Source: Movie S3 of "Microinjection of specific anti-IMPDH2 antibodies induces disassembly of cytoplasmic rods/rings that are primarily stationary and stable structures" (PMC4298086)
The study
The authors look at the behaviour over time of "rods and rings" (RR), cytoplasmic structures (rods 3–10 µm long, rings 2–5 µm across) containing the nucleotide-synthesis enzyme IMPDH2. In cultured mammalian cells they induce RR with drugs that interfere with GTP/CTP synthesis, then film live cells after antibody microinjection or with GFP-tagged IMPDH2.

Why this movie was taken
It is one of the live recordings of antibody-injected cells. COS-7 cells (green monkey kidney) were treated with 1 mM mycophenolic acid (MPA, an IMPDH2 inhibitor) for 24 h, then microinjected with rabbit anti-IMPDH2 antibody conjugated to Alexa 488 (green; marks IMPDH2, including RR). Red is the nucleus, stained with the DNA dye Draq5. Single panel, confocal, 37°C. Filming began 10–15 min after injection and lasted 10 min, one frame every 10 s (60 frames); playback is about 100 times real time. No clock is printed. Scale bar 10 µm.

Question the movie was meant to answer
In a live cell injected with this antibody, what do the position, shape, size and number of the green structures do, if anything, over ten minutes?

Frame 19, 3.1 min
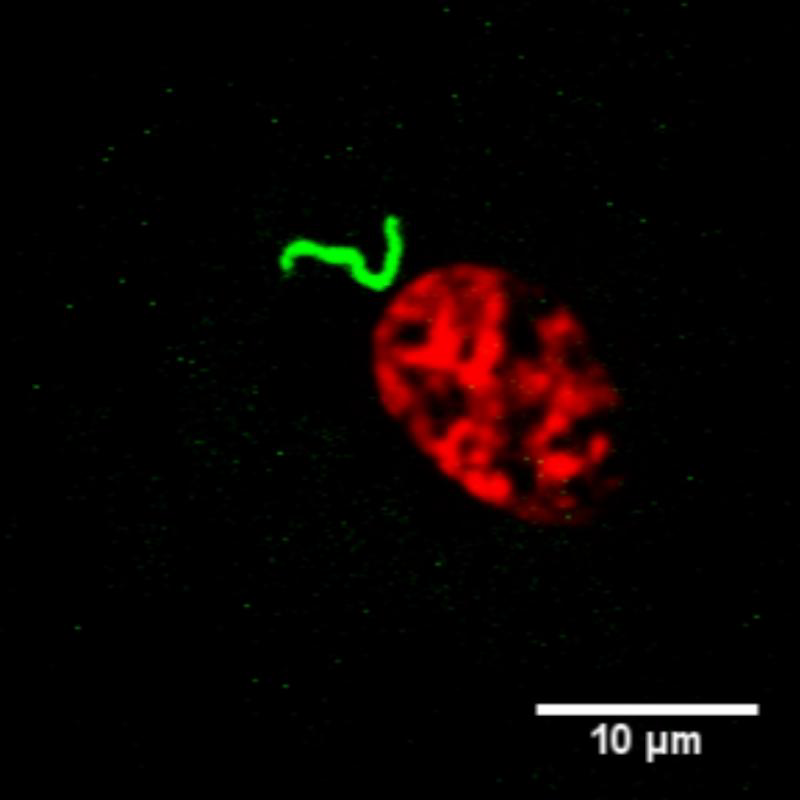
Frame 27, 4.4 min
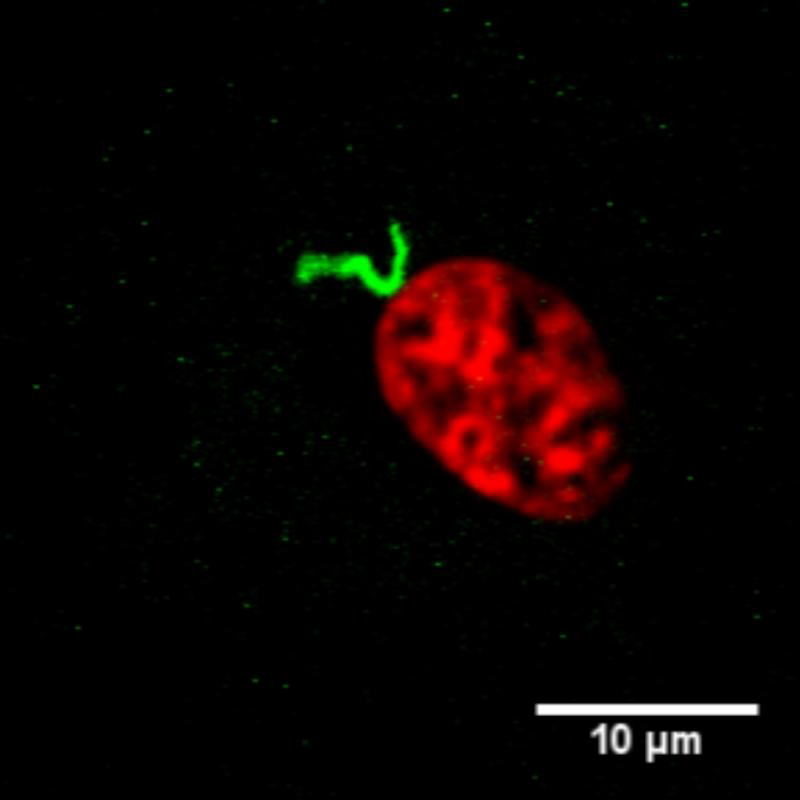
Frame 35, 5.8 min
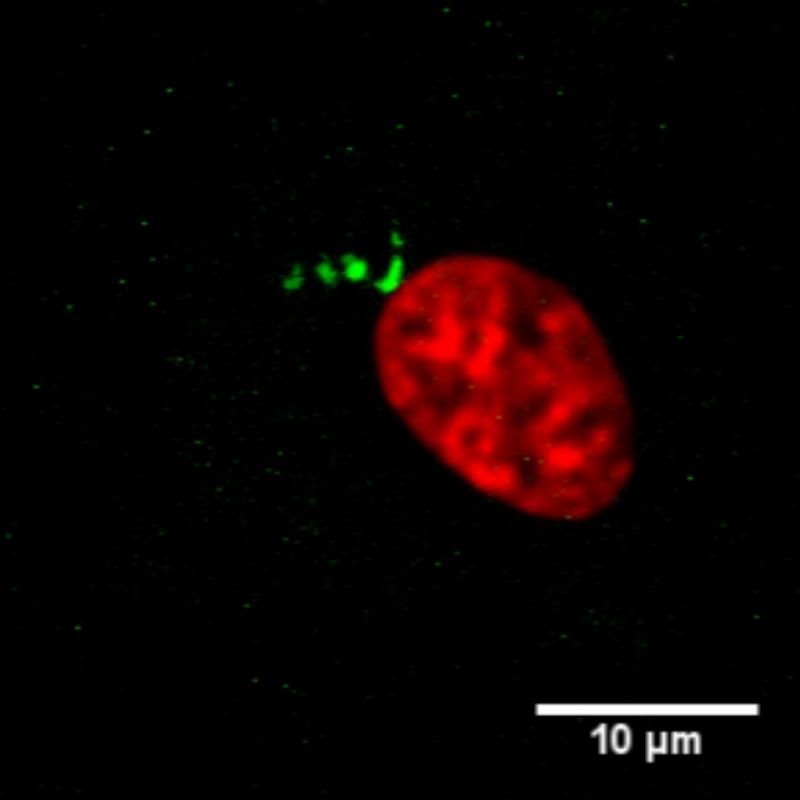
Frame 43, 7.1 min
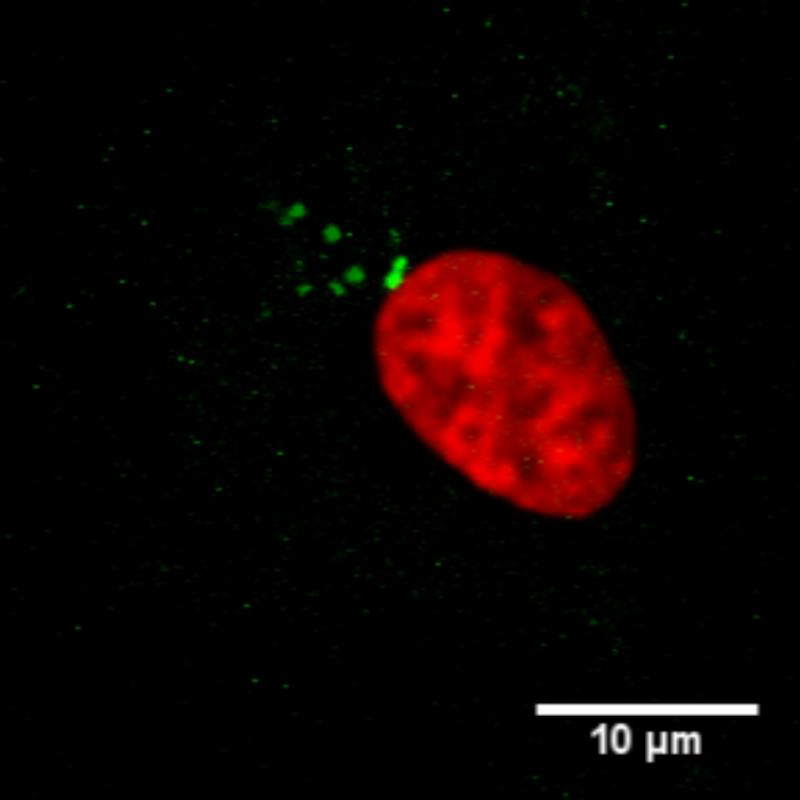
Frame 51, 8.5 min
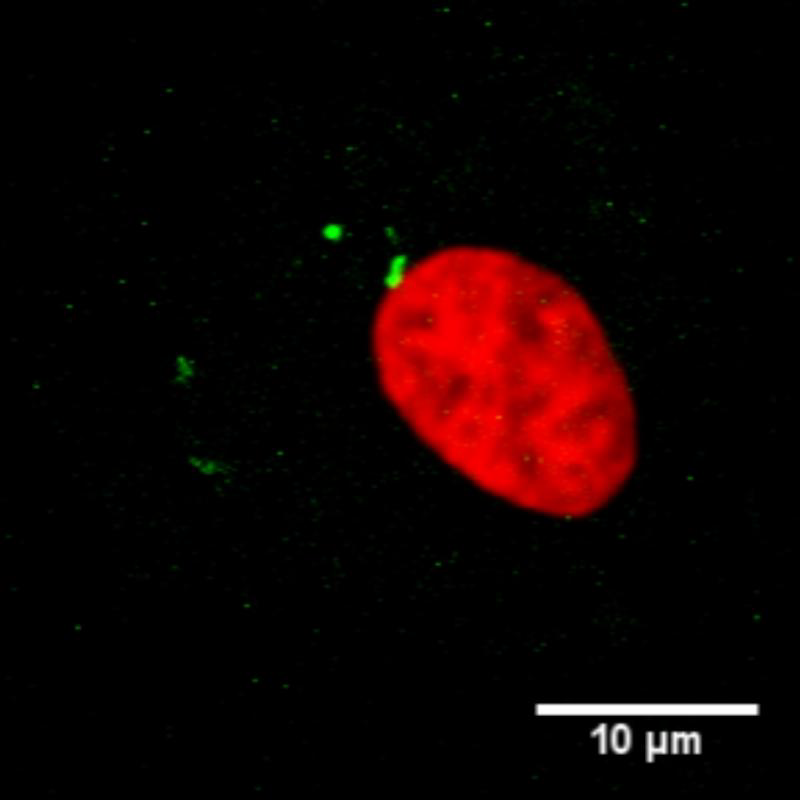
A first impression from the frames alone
The rod breaks into nearly evenly spaced beads almost at once. Frames: the rod is continuous at about 5.3 min. By 5.6 min the outer arm and bend form a row of four pieces, and a remnant persists at the inner tip. My rough spacing between neighbouring pieces is similar along the row, about 1.3-1.4 µm. Random severing should give uneven pieces, and loss from the ends should give one shrinking piece. Inference: even spacing suggests a built-in period in the bundle (joints between overlapping filaments, or bends of the wavy arm), a pearling-like instability, or antibody gathering IMPDH2 into nodes. The chromatin pattern barely changes during the break and resembles the pattern at about 0.8-1.0 min, when the rod was whole, so a simple focus change explains it poorly. There are only three spacings in one rod.

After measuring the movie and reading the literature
Enzyme rod breaks into a row of beads
In one cell injected with antibody against the enzyme IMPDH2, the single slowly shrinking enzyme rod broke into four or five pieces between two consecutive recorded images; the pieces were roughly evenly spaced but unequal in brightness, and one rod cannot show that the spacing follows a rule.

What was not tested comes first. There is no z-stack, the antibody is the only green label, and no other rod shows this pattern. Cause and spacing rule are therefore open; what follows concerns one rod in one cell.

The rod breaks. It is one connected structure in frame 32 and four pieces with an inner-tip remnant in frame 34. Green in the gaps drops to a small fraction of the bead signal, although some pieces still merge at a very low threshold until frame 36. The nucleus barely changes across that step (correlation 0.984, shift about 0.1 px), so a focus jump is unlikely.

How fast it breaks cannot be judged. Odd frames are averages of their neighbours, so frame 33, which looks half broken, mixes before and after. The break lies within one real image interval. Fig. 3C appears to show frames 34, 36 and 38 as panels 2 min apart, although they are consecutive real images and the movie caption says 10 s.

The rod was already failing. It lost area from 7.2 to 4.9 um2, and its outer arm shortened and kinked. Afterwards pieces wander and change depth.

The even spacing is partly right: 1.51, 1.32, 1.57 and 1.66 um in frame 34, then 1.55, 1.38, 1.82 and 1.73 um in frame 36. Random cuts do as well in 1-12% of cases for frame 34 and 2-26% for frame 36, which favours regularity slightly. Signal per piece differs 13-fold in frame 34 but only 3-fold among the beads in frame 36. One bead sits on an earlier bulge; another does not.

In S2, 0 of 7 visible rods break into a simultaneous even row. They shorten, collapse to dots or, in the clearest case, lose one end and later the other. Two S2 results go against me: gaps there open and close between images, and one dim rod is evenly spotted at about 0.7-0.8 um in frame 1 before looking nearly continuous. Rods in S1 and S4 persist.

The paper already reports this rod breaking into pieces, with an IgG control, an antibody dose effect and a comparison with antibody-injected intermediate filaments. Guanosine-driven disassembly elsewhere is gradual fading, so antibody may impose its own route; that is inference. Only the spacing is unreported, and one rod cannot support it. The result is an ordinary, reported break with an unproven regularity.

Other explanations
1. Built-in period (filament joints, bends). For: CV 9-12%; one bead on an earlier bulge; a dim S2 rod shows four spots in frame 1 at about 0.7-0.8 um (positions). Against: that S2 value is half as large, the spots are faint and give way to a nearly continuous rod in frames 3-10 before it collapses to a dot, so it is not a break; the bright S2 right-hand rod splits at one end first and the other end later, 1.79 um (frame 32), then 1.55 and 1.36 um (frame 42) with unequal pieces. About 10%. Missing test: many rods.
2. Pearling-like instability. For: rounded pieces; spacing/width about 2.2, but width is optically blurred, so not a test. Against: no regular undulation in frames 28-32, unequal bead signal. About 5%.
3. Antibody gathers IMPDH2 into nodes. Not testable: the antibody is the only green label. About 5%. Loss of label alone would not explain later movement of pieces.
4. Continuous rod crossing the section. For: gaps that reopen in S2 and later depth changes here (green 155k in frame 48, 294k in frame 54). Against: steady nuclear section and pieces that later separate by many um. Below 5% for the break; partial tilt at frame 34 is not excluded.
5. Video artefact. Blending makes frames 33 and 35, not the beads, which are in frames 34 and 36 and Fig. 3C.

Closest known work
Nearest: PMC4298086 (opened, source). Same rod, same break, reported; left over as unreported is only the approximate spacing in one rod. It cites older work on antibody-injected intermediate filaments breaking into small spheroid aggregates (known to me here only through this paper).
PMC6220823 (opened in part): guanosine-driven disassembly of IMPDH2 cytoophidia is gradual fading, synchronous within a cell; no row of beads in the passages read. Different trigger and label.
PMC10931788 (passages only): Drosophila CTPS cytoophidia vanish quickly past a supposed threshold; no beads in those passages.
PMC9569780 (abstract only): CTPS cytoophidia are reticular by STED.

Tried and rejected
Tested and rejected as the cause: focus jump, threshold-made gaps (partial merging at threshold 40 in frame 34), beads from frame blending. Timing from frames 33 and 35 rejected: they are averages. Lengths for frames 28-32 in a check picked up the scale bar and were discarded for a check. The spotty dim S2 rod was set aside as evidence for breakage because it looks nearly continuous afterwards. S1: the main rod persists but a small separate green spot fades. Fig. 3B spots are too few pixels to measure. Searches for intermediate-filament antibody spheroids and pearling of protein bundles gave nothing that fits.

